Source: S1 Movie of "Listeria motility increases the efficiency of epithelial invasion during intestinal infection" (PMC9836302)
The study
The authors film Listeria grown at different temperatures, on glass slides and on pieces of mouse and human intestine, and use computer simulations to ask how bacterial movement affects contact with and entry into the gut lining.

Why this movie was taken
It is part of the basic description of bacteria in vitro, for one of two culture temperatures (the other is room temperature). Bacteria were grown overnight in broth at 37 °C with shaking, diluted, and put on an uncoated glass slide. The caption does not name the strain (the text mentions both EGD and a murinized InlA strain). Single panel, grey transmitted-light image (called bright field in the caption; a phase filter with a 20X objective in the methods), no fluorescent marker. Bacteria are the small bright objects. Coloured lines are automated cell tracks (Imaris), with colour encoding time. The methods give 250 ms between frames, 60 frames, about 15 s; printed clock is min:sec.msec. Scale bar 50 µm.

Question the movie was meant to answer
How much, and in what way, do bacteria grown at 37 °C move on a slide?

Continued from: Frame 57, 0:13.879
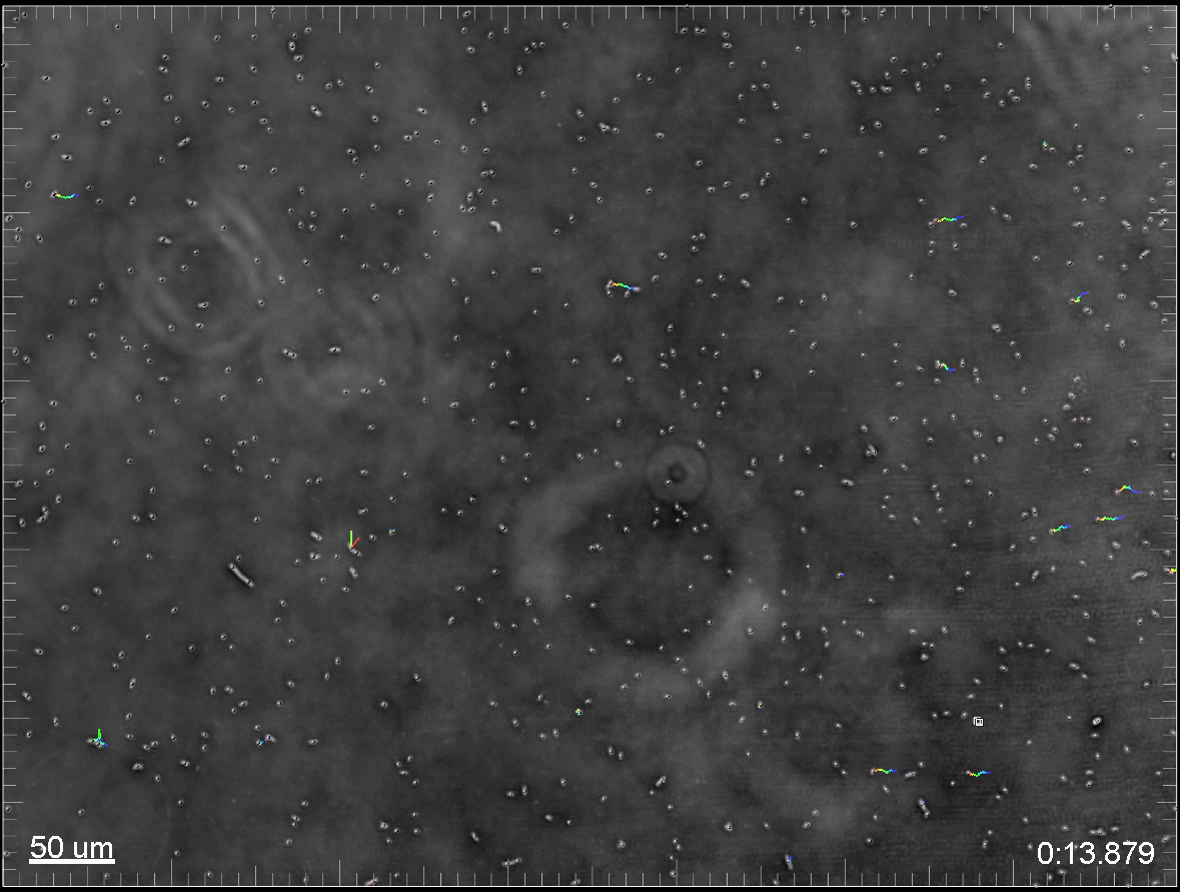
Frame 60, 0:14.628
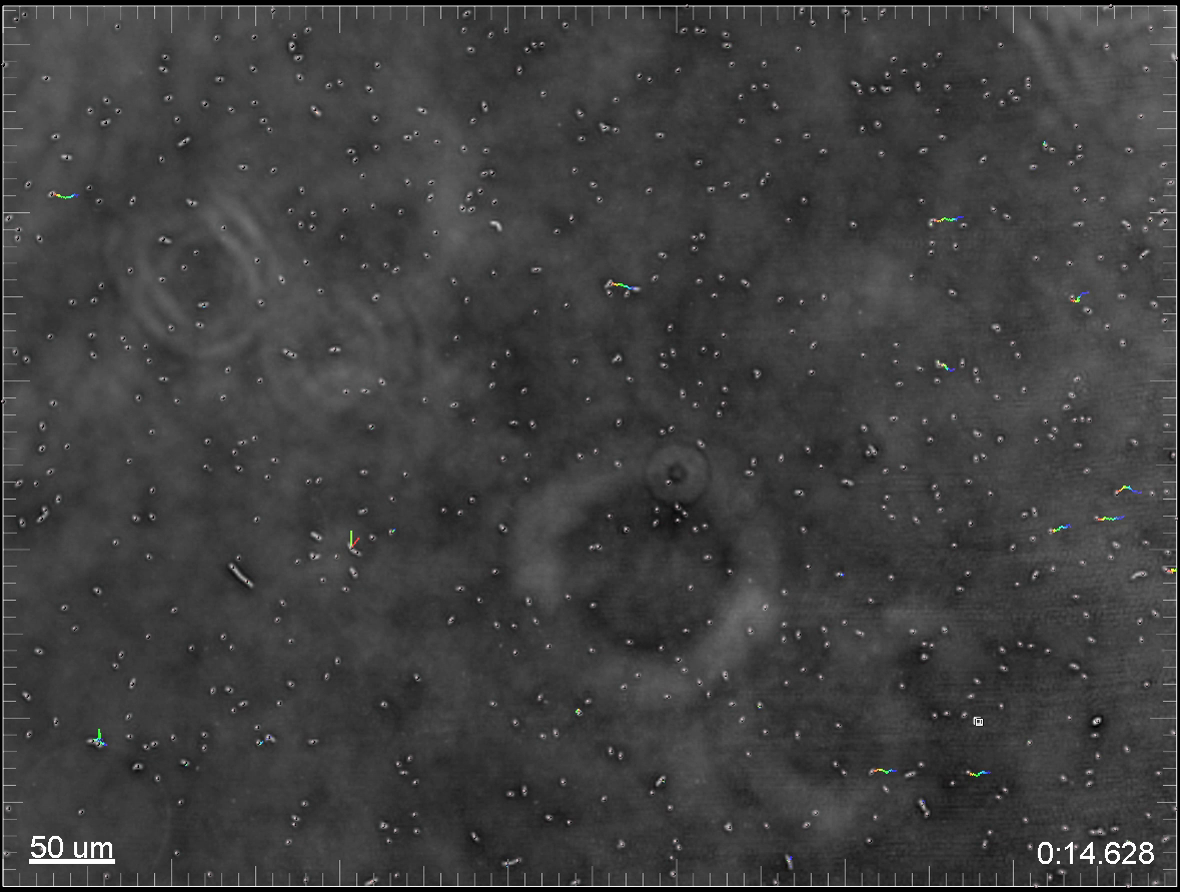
The bacteria end the movie as they began it, mostly held on the glass, with a few loose cells carried slowly by the fluid. Over these last 0.75 s the clearest drifters add at most about 1 to 2 µm in the shared direction, and several add nothing measurable. The foremost one comes up against a resting cell, and whether it sticks there cannot be seen. The longest paths end at about 15 to 17 µm after almost 15 s, a net speed of about 1 µm/s. Across the drift these cells wander no more than freely diffusing bacteria would, so nothing beyond flow and Brownian motion is needed. The pair and the curved rod with the false stretches have not moved.

Only about a dozen of some 600 cells show clear net displacement, and all of it looks passive. This is what MogR repression of flagellar genes at 37 °C would predict, but attachment to uncoated glass could give the same picture. In the companion room-temperature movie about two thirds of the cells leave their places and many swim at around 10 µm/s, so adhesion alone is a poor explanation here. Flagellin staining would test repression more directly.

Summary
*Listeria* swims with rotating flagella. From other work, MogR represses the flagellar genes near 37 °C once its antagonist GmaR is lost (PMC3150276), so few cells should have working motors. Flagella are not visible here. From 0:00 to 0:14.6 nearly all of about 600 bacteria, including a 17 µm filament or chain, kept their places, typically to within 0.3 µm. Free diffusion would have moved them a few micrometres, so most were probably held by the glass. About ten loose cells moved slowly from the first seconds. Cells far apart headed the same way at about 1 µm/s, and the longest paths reached about 15 to 17 µm by the end. Shared movement without turns, with only Brownian wander across it, fits weak fluid flow. The stalls of some cells suggest brief contacts with glass. One pair crept about 5 µm the same way, swung and bent in its first 8 s, then stopped. Three abrupt track stretches across the drift, on that pair at 0:08.6 and on one curved rod at 0:09.9 and 0:12.6, are probably tracking errors, because neither bacterium left its place as they appeared.

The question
The movie answers how much clearly: bacteria grown at 37 °C hardly move on this slide. Only about 2% show net displacement over 5 µm, as comparing 0:00.000 with 0:14.628 shows. It answers in what way fairly well. The parallel paths growing through 0:03.878, 0:07.879 and 0:11.879 look like slow passive drift, without the fast, turning runs of swimming *Listeria*. Flow was inferred from the shared direction, not measured separately. This movie alone does not show why the cells are still, since flagellar repression and attachment to glass look alike. The companion movies help. At room temperature about two thirds of the cells leave their places and many swim at around 10 µm/s, while room-temperature flagellin (*flaA*) mutants stay put much as these cells do. Loss of flagella is therefore the likelier root cause, with the glass holding cells that cannot swim. Strain and preparation may differ between these movies, and flagella were not stained.

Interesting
1. Most cells hold to bare glass, apparently without swimming. Room-temperature *flaA* mutants in a companion movie do the same, so flagella are not needed to keep a cell in place. Another study found that cells grown at 37 °C show Brownian motion near a surface (PMC10470941), so stillness is not inevitable. Wall or surface proteins may attach them; I am fairly sure they are held, but unsure how. Compare coated glass, surface-protein mutants, and resistance to controlled flow.

2. One pair drifted, swung by about 30° and bent at its middle before stopping at about 0:08. The trailing end may have been partly stuck while fluid pulled the other round, with the junction between daughters acting as a hinge. I am sure of the movement and less sure of the attachment. Film pairs at higher magnification in known flow, with a membrane stain to show the septum.

3. One body about 17 µm long lies among short rods and pairs. It could be a chain whose daughters failed to separate, for instance through low cell-wall hydrolase activity, or a filament with blocked division. Its outline shows no waists at this magnification, which leans towards a filament. I am sure of its length but not of its nature, and it is a single example here. Membrane and DNA stains would show septa, and counts across cultures would show whether it recurs.

